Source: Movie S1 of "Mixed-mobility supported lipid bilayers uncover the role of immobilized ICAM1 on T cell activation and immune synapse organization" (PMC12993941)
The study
The authors place human CD8+ T cells on glass-supported lipid bilayers that present an anti-TCR Fab and the adhesion ligand ICAM1. The Fab is laterally mobile in both bilayer types; ICAM1 is either mobile (His-tagged extracellular domain) or immobile (full-length protein). They ask how ICAM1 mobility affects the T cell contact.

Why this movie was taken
It follows T cells from first contact with each bilayer. Left: mobile bilayer; right: mixed-mobility bilayer (immobile ICAM1, mobile Fab). Top, yellow: Lifeact-mCitrine, introduced as mRNA, marking F-actin. Bottom, magenta: the fluorescent anti-TCR Fab, which is in the bilayer itself. TIRF microscopy shows only the zone near the glass. One frame every 3 s, 0 to 180 s by the printed clock. Scale bar 5 µm.

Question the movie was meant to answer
How do F-actin and the anti-TCR Fab become arranged in the contact over time, and does this depend on whether ICAM1 is mobile?

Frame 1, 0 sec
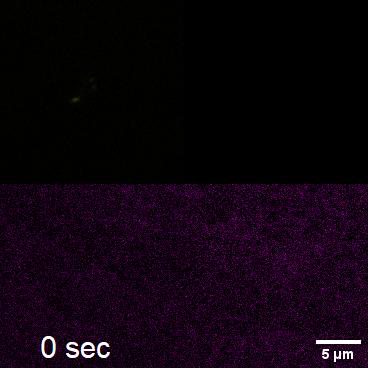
A human CD8+ T cell is about to build an immune synapse on a bilayer standing in for a target cell. Its TCRs bind the anti-TCR Fab, and its integrin LFA-1 binds ICAM1. In other work on such bilayers, TCR signalling drives Arp2/3-dependent actin growth at the cell edge. The cell spreads, and inward actin flow plus myosin contraction carry TCR microclusters toward the centre. LFA-1 links that flow to ICAM1: mobile ICAM1 can be dragged along, whereas immobile ICAM1 should resist, loading the integrin and giving the actin something to pull against. Because the Fab is free to diffuse on both bilayers, the comparison asks whether ICAM1 anchorage alone changes spreading, actin layout and Fab gathering.

Contact is only beginning. On the mobile bilayer, the cell touches down at two or three separate spots, each micron-sized or smaller, where Lifeact reports F-actin within the TIRF zone; these are probably microvillar tips or small protrusions probing the surface. On the mixed-mobility bilayer, no F-actin is detectable, so that cell has probably not yet come close enough. The Fab forms no distinct clusters on either bilayer, as expected before TCRs capture and concentrate it; its slight unevenness is within the noise.

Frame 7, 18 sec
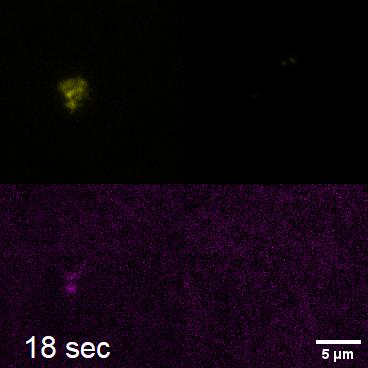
On the mobile bilayer, the cell turns probing into a committed, spreading contact. Its separate F-actin spots draw together into one small patch by about 9 s, which brightens and then widens quickly to roughly 3.5 µm by 18 s. Fab enrichment emerges at about 12 s, showing that TCRs are capturing diffusing Fab faster than it escapes. It is strongest at the patch's narrow end, near the brightest early touchdown, with a fainter arm along the line of first contacts, so the oldest contacts have probably had longest to collect Fab. The broad, newer actin area holds less. Fab became detectable just before the fastest spreading, which fits TCR signalling promoting actin growth, but the order alone doesn't prove it.

On the mixed-mobility bilayer, the cell first touches down at about 15–18 s, at small spots up to about 5 µm apart, without detectable Fab clusters. It is therefore at the stage the other cell showed at 0 s. This lag probably reflects later arrival, so the cells should be compared by contact age, not clock time.

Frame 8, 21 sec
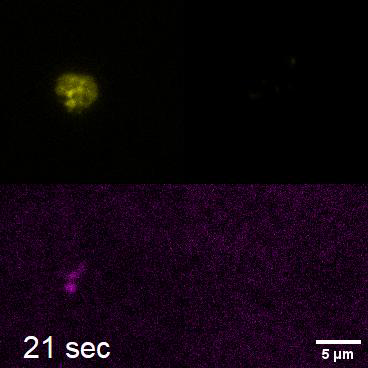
On the mobile bilayer, the T cell spreads from a wedge into a nearly round contact about 4.5 µm across. The growth is lopsided: the flank beside the narrow end advances about 1 µm in 3 s, the broad end roughly half that, while the narrow end, the oldest contact, barely moves. That pattern fits actin polymerization pushing the edge outward from an anchored site, although membrane settling into the TIRF zone could contribute. F-actin is brightest at and near the early contact and thinner in the new area.

The Fab stays in the same spot and arm, slightly stronger, and does not follow the advancing edge. Spreading therefore outpaces detectable Fab capture, and there is no clear inward transport yet.

On the mixed-mobility bilayer, the cell is still probing: two spots persist, one fades, and a few fainter ones appear between them. These are probably protrusions touching and withdrawing. Still without Fab clusters, this contact is too young to reveal an effect of ICAM1 anchorage.

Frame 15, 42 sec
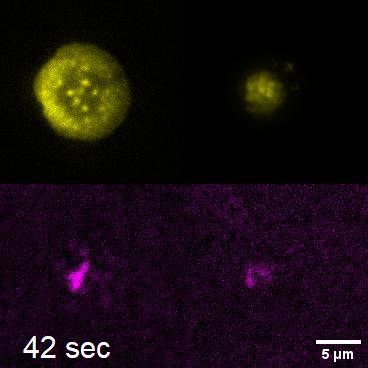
On the mobile bilayer, the T cell spreads around its oldest contact and begins to form synapse-like zones. Its edge slows modestly but still widens the contact to about 11 µm, wrapping past the once-static narrow end by 36 s. The main Fab cluster intensifies with little displacement, so it becomes central mainly because the cell expands around it. F-actin thins centrally inside a broad peripheral band, leaving distinct foci. Some lie over the Fab arm, resembling the WASP-dependent foci at TCR microclusters in other T cells. Faint Fab patches farther out from about 36 s suggest newer membrane is now capturing Fab too.

On the mixed-mobility bilayer, the cell moves from probing to spreading: spots multiply, then one end consolidates into a 4.4 µm contact while outlying spots remain separate. Fab appears there around 30 s, 12–15 s after touchdown, then forms a patchy hook. Lag and size roughly match the other cell at similar contact age, so no clear effect of ICAM1 anchorage is visible yet.

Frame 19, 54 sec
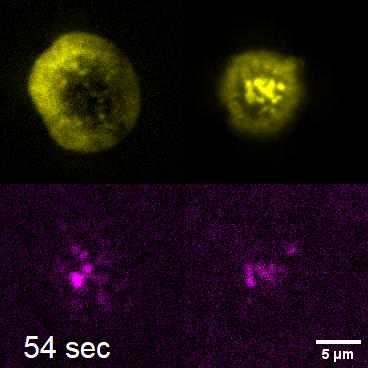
On the mobile bilayer, the T cell clears F-actin from its centre while its edge keeps advancing, widening the contact to about 12–13 µm. The central foci fade in place, so local disassembly probably exceeds assembly there, though membrane lifting from the TIRF zone could contribute. Several foci farther out drift inward by about 0.5 µm as they dim, and the outlying Fab clusters drift inward too, at about 1–2 µm/min, so transport toward the centre has already begun. In mouse CD4 T cells, foci likewise travel with TCR microclusters and go out once they reach the centre (PMC4355629). The main Fab cluster barely moves, resolving into a compact core and separate neighbours.

On the mixed-mobility bilayer, the cell enters rapid spreading, doubling to about 9 µm and engulfing an outlying touchdown. That spot gains Fab by about 45 s, while the spreading front is still separate from it, so a single probing contact can evidently capture TCR ligand. The oldest area fills with bright F-actin foci overlapping the central Fab, probably TCR-driven actin assembly, and the Fab there does not drift inward. At comparable size, the mobile-side centre was no brighter than its periphery, so anchored ICAM1 may favour central actin, but one cell each and slightly different stages leave this tentative.

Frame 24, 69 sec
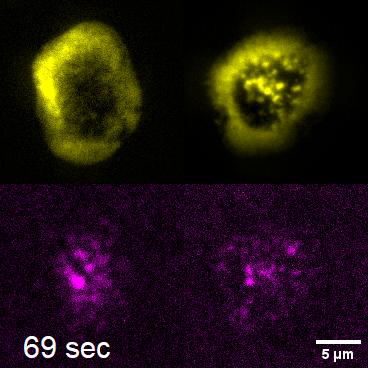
On the mobile bilayer, the T cell stops spreading evenly. Two opposite ends advance, lengthening the contact from about 13 to 16 µm, while its width stays near 12 µm. One flank stalls and indents as F-actin concentrates there, perhaps through contraction or filaments piling up behind a halted edge. The remaining central foci fade, yet the main Fab cluster stays put and fainter Fab builds up around it, so Fab retention does not require detectable F-actin foci. The outlying Fab clusters keep moving inward, at roughly 2–3 µm/min for the outermost, even as the two ends push outward. Fab transport therefore doesn't wait for the whole contact to contract.

On the mixed-mobility bilayer, the cell grows to about 13–14 µm, with one ragged, stalled stretch of edge. It also clears actin inside a peripheral band, so anchored ICAM1 doesn't prevent central thinning. Bright foci persist, however, and new ones appear in the widening interior. Several coincide with small Fab clusters, including near the engulfed touchdown, consistent with local TCR-driven assembly. At matched contact age (roughly 54 s), the mobile-side foci were nearly gone, which strengthens the case for anchorage prolonging foci, though still from one cell each. Fab clusters here hold position despite the actin around them.

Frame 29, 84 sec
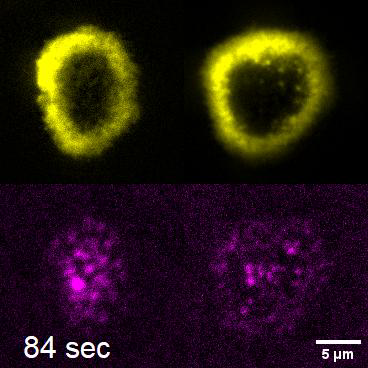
On the mobile bilayer, the T cell switches from spreading to slight contraction. Its contact shortens from about 16 to 14.5 µm, its edge roughens, and the F-actin band brightens into a closed ring. This suggests edge growth no longer outpaces inward flow, probably with myosin compacting the ring. The main Fab cluster stays put while more discrete small clusters resolve around it. The outermost of these creep inward at only about 1 µm/min, slower than during spreading, so early contraction does not hasten gathering.

On the mixed-mobility bilayer, the cell fills its stalled indentation by about 75 s and rounds out to 14–15 µm. Its foci then fade mostly in place, the older central ones first, leaving a few near one flank by 84 s while the ring brightens, perhaps as actin subunits are redistributed. Fab clusters persist where foci vanished, so retention here doesn't need visible foci either. Counted from first contact, this centre clears only about 10 s later than the mobile-side one, so any effect of anchorage on foci is a small delay. The clearer contrast is in the Fab: dominated by one cluster with neighbours edging inward on mobile ICAM1, dispersed and stationary on immobile.

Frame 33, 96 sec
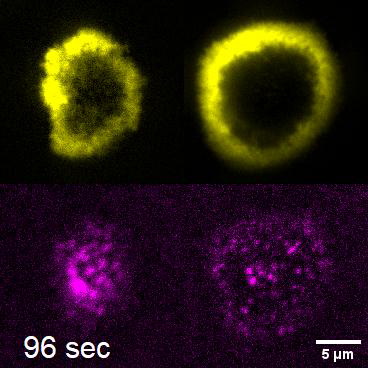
On mobile ICAM1, the T cell's contraction becomes lopsided. One long flank pulls in by up to about 1 µm and notches, its F-actin breaking into dense clumps while the opposite side thins. Local myosin contraction or weak edge anchorage could explain this. The main Fab cluster barely moves but broadens and merges with neighbours into an arc along the retracting flank. The outermost Fab clusters speed up again, moving inward by about 0.6 µm in 12 s, roughly 3 µm/min. Transport therefore helps build the arc, though continued Fab capture also brightens it.

On immobile ICAM1, the cell keeps spreading, from roughly 14.5 to 16 µm, and becomes rounder. Its last foci disappear by 96 s, and the ring's inner margin moves outward with the edge, so disassembly probably clears actin behind the advance. The central Fab clusters hold position as small ones multiply toward the periphery, and those stay where they form. At similar contact age (about 80 s), the mobile-side cell was already shrinking, so anchored ICAM1 may help sustain spreading, although this is still one cell each.

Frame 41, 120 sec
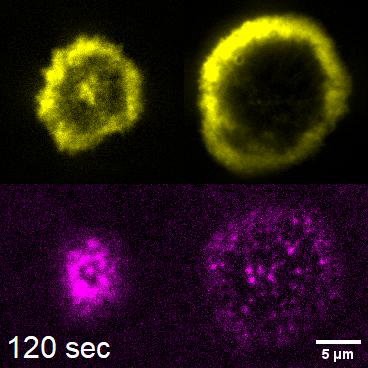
On mobile ICAM1, the T cell gathers TCR ligand centrally. The arc of Fab clusters closes into a bright, 5–6 µm ring around a small hollow as outlying Fab keeps moving in at about 3 µm/min, while continued capture probably adds brightness. The contact shortens from about 14 to 13 µm, while its notched flank re-extends and the dense F-actin clumps there disperse by about 105 s, so that retraction was transient. F-actin also returns centrally: a small focus appears around 105 s and grows into a patch nearly 2 µm across, overlapping the Fab ring's hollow. It may be new local assembly, filaments compacted by inward flow, or membrane settling closer.

On immobile ICAM1, the cell still spreads, to about 17–17.5 µm, with one flank static. Faint F-actin foci reappear in its cleared interior from about 111 s, at nearly the same contact age as the mobile-side focus, so the start of this return does not visibly depend on ICAM1 mobility. Its brightest Fab clusters barely move. Since this Fab can diffuse, either anchored adhesions resist inward flow or too little actin remains there to carry clusters. In other work, integrin engagement slows actin flow most when the ligand is immobile (PMC5778112), which favours the first.

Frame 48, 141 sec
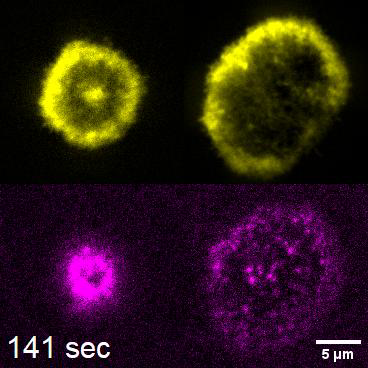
On mobile ICAM1, the T cell consolidates a concentric synapse. Its notched flank fills out, and the contact settles into a nearly round shape about 12 µm across with a smoother F-actin ring. Outlying Fab clusters join the central ring, which becomes brighter and more compact, so gathering and probably capture continue. The central F-actin patch loosens around 132 s, then re-forms in the Fab-poor hollow, suggesting dynamic turnover.

On immobile ICAM1, the cell stops spreading and narrows. Two opposite flanks flatten, one by roughly 1 µm, and the ring thins, most severely on one side. Meanwhile, F-actin refills the cleared interior: the faint foci brighten and multiply from about 126 s, then give way to a faint, patchy mesh, probably from new assembly or redistributed ring actin. The main Fab clusters still hold position, although Fab lines up along one flattened flank. Lack of interior actin alone therefore explains their immobility less well, and resistance from anchored adhesions gains some support. At similar contact age (about 120 s), the mobile-side cell had already gathered its Fab.

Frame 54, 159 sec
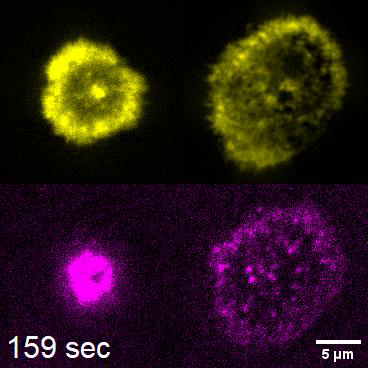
On mobile ICAM1, the T cell further compacts its synapse. Fab fills much of the central hollow, leaving a small off-centre gap, while the surrounding cluster stays about 5 µm across. The F-actin patch overlapping that gap tightens into a bright spot, so actin there persists as Fab closes in. By 156–159 s the outer ring becomes broader, clumpier and lobed, with shallow indentations, probably from uneven contraction or renewed local protrusion.

On immobile ICAM1, the cell loses its sharp ring-and-clearing layout. The ring dims as the interior mesh thickens, first inward from one flank, then from about 153 s as patches around dark holes. Bleaching alone wouldn't brighten the interior, so actin is probably being redistributed or assembled there; the holes could be actin-free or raised membrane. One flank and one end retract by roughly 1 µm, yet the main Fab clusters still barely move. With more actin now around them, anchored adhesions resisting inward flow remains plausible, but flow itself isn't resolved.

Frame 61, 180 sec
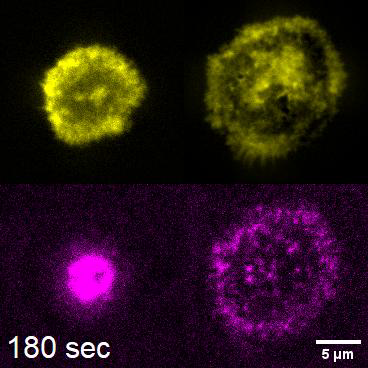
On mobile ICAM1, the T cell keeps its compact synapse while its actin relaxes. The lobed ring smooths and dims as the contact shortens from nearly 12 to 11 µm. The central F-actin spot fades by 168 s, then returns as looser foci, again suggesting turnover. Fab nearly fills its 5 µm cluster, so retention tolerates these fluctuations.

On immobile ICAM1, the cell builds a new central actin domain. A focus beside a dark hole brightens around 165 s, then a patch several microns wide appears by 174 s and persists, too fast for simple edge flow to be an obvious source; local assembly or membrane settling is more likely. One end retracts, leaving spikes, probably filopodia or retraction fibres. Peripheral Fab sharpens into a punctate rim slightly inside the actin edge, hinting at modest inward movement, but interior clusters stay put even where the patch overlaps them.

At matched contact age (about 160 s), Fab is gathered on mobile ICAM1 but dispersed on immobile. This fits anchored adhesions resisting transport, though one cell each cannot establish it.

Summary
A T cell senses its target by spreading over it: TCRs capture ligand, actin growth pushes the edge outward, and inward flow with myosin contraction is thought to gather TCR clusters, with LFA-1 linking actin to ICAM1. On mobile ICAM1, the cell probes at 0 s, captures Fab by 12 s, and spreads to about 11 µm by 42 s with central F-actin foci. Its centre clears by about 54 s while it is still spreading, and outlying Fab clusters already drift inward. It lengthens to about 16 µm by 69 s, then contracts within an actin ring by 84 s. Fab closes into a central ring by 120 s and a compact 5–6 µm cluster by 180 s, inside an 11 µm contact.

On immobile ICAM1, the cell touches down at 15–18 s and goes through similar probing, foci and clearing, but spreads longer, to about 17 µm at 120 s. Its Fab clusters multiply yet hardly move. Faint foci reappear inside from about 111 s, and after about 126 s its ring dims and actin refills the interior, ending in a patchy, roughly 16 µm contact with dispersed Fab and a punctate rim.

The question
The movie answers partly. Both cells pass from actin spots to a filled contact with foci (42 s; about 54 s on immobile ICAM1) and then a ring around a cleared centre (84 s), so early actin organization does not visibly need mobile ICAM1. Fab behaviour diverges early: on mobile ICAM1, outlying clusters move inward from about 45 s at roughly 1–3 µm/min, whereas on immobile ICAM1 interior clusters show no measurable drift. By 120 s Fab forms a central ring on mobile ICAM1 but remains scattered on immobile, and by 180 s it is a compact cluster versus separate clusters and a rim. The immobile-side cell keeps capturing Fab, so it differs in transport rather than simply failing to bind. Its contact also stays larger, with a less ordered late actin layout; another movie of the study shows the same actin contrast in one more pair, a ring around a thinned centre versus actin across a wider contact. The later touchdown doesn't explain this, since the contrast holds at matched contact age. However, one cell each here cannot establish that ICAM1 mobility causes it, and the mechanism isn't shown.

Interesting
First, F-actin foci overlap early Fab clusters in both cells, then fade while Fab stays. On mobile ICAM1 several outer foci drift inward as they dim, as do the outlying Fab clusters; on immobile ICAM1 foci fade mostly in place. Foci may serve early TCR signalling or capture but not retention; in mouse T cells, WASP-dependent foci support PLCγ1 signalling (PMC4355629). I'm confident of the sequence, not the role. Inhibiting WASP or Arp2/3 before or after the foci appear, while imaging phosphorylated signalling proteins, would separate these roles.

Second, actin returns to both cleared centres at a similar contact age of about 95–105 s: as a patch in the Fab-poor hollow from about 105 s on mobile ICAM1, and as faint foci from about 111 s, then a broad mesh, on immobile. It could be new assembly, redistribution, or membrane settling. In cytotoxic T cells on target cells, actin stays low for more than 6 min and recovers after granule secretion (PMC4448150), so this early return is probably a different event. The return is clear; its cause isn't. A membrane marker with photoactivatable actin would distinguish the causes.

Third, on immobile ICAM1, interior Fab clusters keep their places from about 48 to 180 s, both while foci surround them and after actin returns, while peripheral Fab forms a rim. Anchored adhesions may block transport, or interior flow may be weak; immobile integrin ligands do slow actin flow in other work (PMC5778112). My confidence in the mechanism is moderate. Tracking actin speckles and Fab clusters, with LFA-1 blockade, would test it.

